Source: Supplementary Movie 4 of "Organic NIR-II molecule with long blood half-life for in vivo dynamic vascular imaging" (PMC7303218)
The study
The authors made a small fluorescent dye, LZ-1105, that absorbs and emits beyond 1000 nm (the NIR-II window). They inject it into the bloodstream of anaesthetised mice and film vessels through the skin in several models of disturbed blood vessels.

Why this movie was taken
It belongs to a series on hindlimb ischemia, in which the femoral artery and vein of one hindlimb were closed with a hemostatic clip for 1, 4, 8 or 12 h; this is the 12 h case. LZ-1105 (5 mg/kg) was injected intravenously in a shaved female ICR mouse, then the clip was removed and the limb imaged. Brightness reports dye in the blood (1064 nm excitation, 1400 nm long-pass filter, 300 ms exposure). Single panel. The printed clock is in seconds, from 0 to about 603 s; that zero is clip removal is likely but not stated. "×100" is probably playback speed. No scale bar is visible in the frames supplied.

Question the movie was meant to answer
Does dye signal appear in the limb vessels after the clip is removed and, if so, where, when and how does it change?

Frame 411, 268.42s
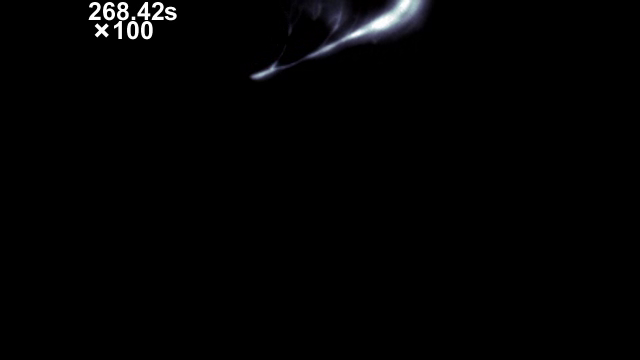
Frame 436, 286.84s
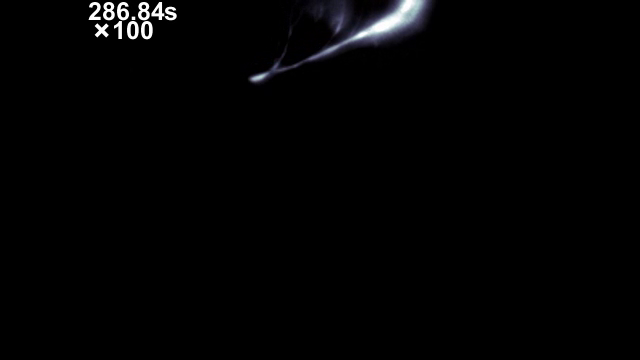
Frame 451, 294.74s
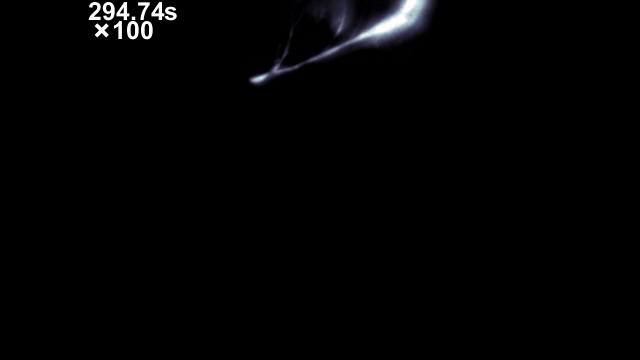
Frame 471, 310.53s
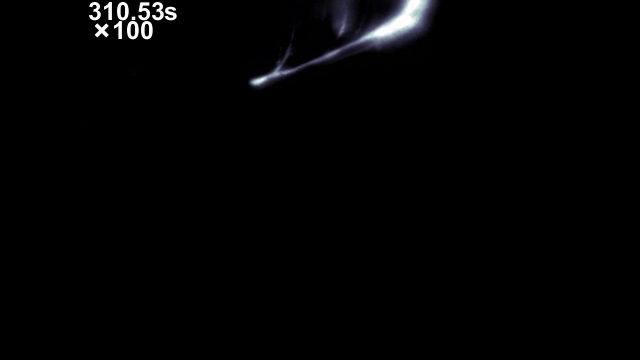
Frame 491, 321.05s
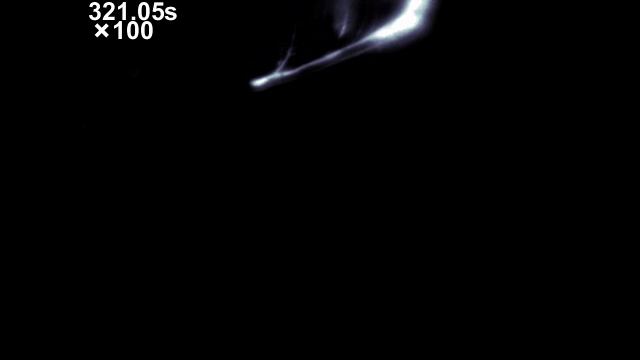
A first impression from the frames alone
The first inlet branch loses its visible link to the main vessel about 40 s before the general collapse, while the branch itself stays bright. Seen: until about 287-292 s a fine line runs from the bend of this branch down to the main vessel. By about 310 s the line is gone. The branch now ends as a bright pointed stub with a dark gap below it, and a soft cloud sits beside the stub until about 345 s. The stub dims only in the later abrupt event. The first junction, which this branch fed, was already dimming from about 231 s. Inference: the mouth of the branch may have narrowed or clotted, so dye pooled upstream in its small vessels while the main vessel lost an inlet. Known from other work: injured endothelium after long ischemia favours spasm and clotting. If so, loss of inflow began before the sudden contraction at 345 s. A link that sank deeper as the limb turned could look the same.

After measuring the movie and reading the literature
Side branch loses its visible link early
In one mouse leg whose main vessels had been clamped for 12 hours, the visible link between the first side branch to fill and the main vessel faded out over about 50 seconds while the branch itself stayed bright, roughly a minute before the vessels dimmed in general.

The test that would settle this, depth or flow measurement at the branch mouth, cannot be run on this movie, and one control came out mixed. The finding rests on one link in one animal.

The femoral vessels were clipped for 12 h. The first dye is seen in a small branch near the groin and where it meets the main vessel, at about 132 s; the link between them shows seconds later and dye spreads along the main vessel. The branch is plausibly an early inlet; the movie does not identify artery or vein.

The loss of the visible link is real. Its brightness holds at 43.7 until 240 s, falls to half at 268 s and 10% at 292 s, and is at the display floor by 303 s. The branch end above the gap stays bright, rising to about 130, partly because the traced point moves to its tip, and drops below half only at 347 s, in the general event. The reader's timing needs one change: fading is gradual from about 250 s. The soft cloud was present from the start and is not evidence of pooling.

The cause is open. For true narrowing: the link does not blur as it fades but shrinks from about 3 to 1.5 pixels wide. Compared with filling at equal brightness, though, the difference is only 0.2-0.4 pixel. Against a purely local closure: a neighbouring thin branch dims from about 14 to 1 over 229-281 s before recovering, and its upper part and other small vessels on that side fade for good. The limb also turns, and the link grows longer in projection. The junction dims before the link does, so loss of this inlet cannot be the only reason for its dimming. Blacks are clipped, so faint residual flow could be hidden. Bleaching and clearance are excluded by the brightening stub.

I put real loss of lumen or flow at about 0.5 and rotation or depth at about 0.35. Clotting has no direct support. That the loss came before the 345 s collapse is seen; that it contributed is untested.

None of the three shorter-clip movies shows a branch lost at its junction, though a distal 8 h vessel tip fills and fades. The paper reports failed 12 h reperfusion and fading from 5.3 min, and says branches did not reperfuse; its 12 h figures do not show this loss. Narrowing and no-reflow after ischaemia are known in other beds, so this is at most a new single case of a known kind.

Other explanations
1) Limb rotation or change in depth (about 0.35): slope, position and stub-junction distance all change, a parallel vessel separates after ~305 s, and the other small vessels dim too; a branch turning end-on could brighten the stub. Against: drift is smooth and begins before the fading, while the link falls from 90% to 10% in 40 s; no broadening. 2) Wider loss of small-vessel inflow on that side, or redistribution of flow, with the link only its clearest part (about 0.1): fits the dimming neighbours; against, one branch recovers and the stub brightens. 3) Display floor alone (about 0.05): hides only the last few levels. 4) Bleaching or dye clearance: rejected, because the stub and main pool brighten; paper half-life 3.2 h.

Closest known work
Nearest opened: PMC7303218, the source of this movie; reports failed reperfusion and fading at 12 h, not the order of loss. PMC5705208 (opened): rat heart, about 40% of capillaries blocked after ischaemia, often at pericyte constrictions. Same: reperfused vessels fail by focal narrowing. Differs: capillaries in heart, with no timed loss of a larger branch. Not opened, search abstracts only: PMC8947765 (kidney pericyte no-reflow), PMC10942987 (brain no-reflow and vasomotion), PMC10703861 (rat limb ischaemia-reperfusion, vessel wall injury). What is left as new: the timing of one branch link's fading before the general dimming, in one animal. Older 12 h flap no-reflow work is from memory and was not found by search.

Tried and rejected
My first version used the neighbouring thin branch as a control that did not dim; its own trace shows it dimming from 229 to 281 s before recovering, so that argument is withdrawn and the probabilities lowered. Automatic ridge tracing jumped between vessels and was replaced by a weakest-point measure. The 'cloud' trace jumps when the stub landmark changes and was not used. Patch tracking of the stub tip stuck in place. Automatic loss scores in the 1 h and 8 h movies are confounded by field shifts; 8 h was rechecked over frames 21-1041 and by eye. Width fits after about 290 s have too few rows to trust.

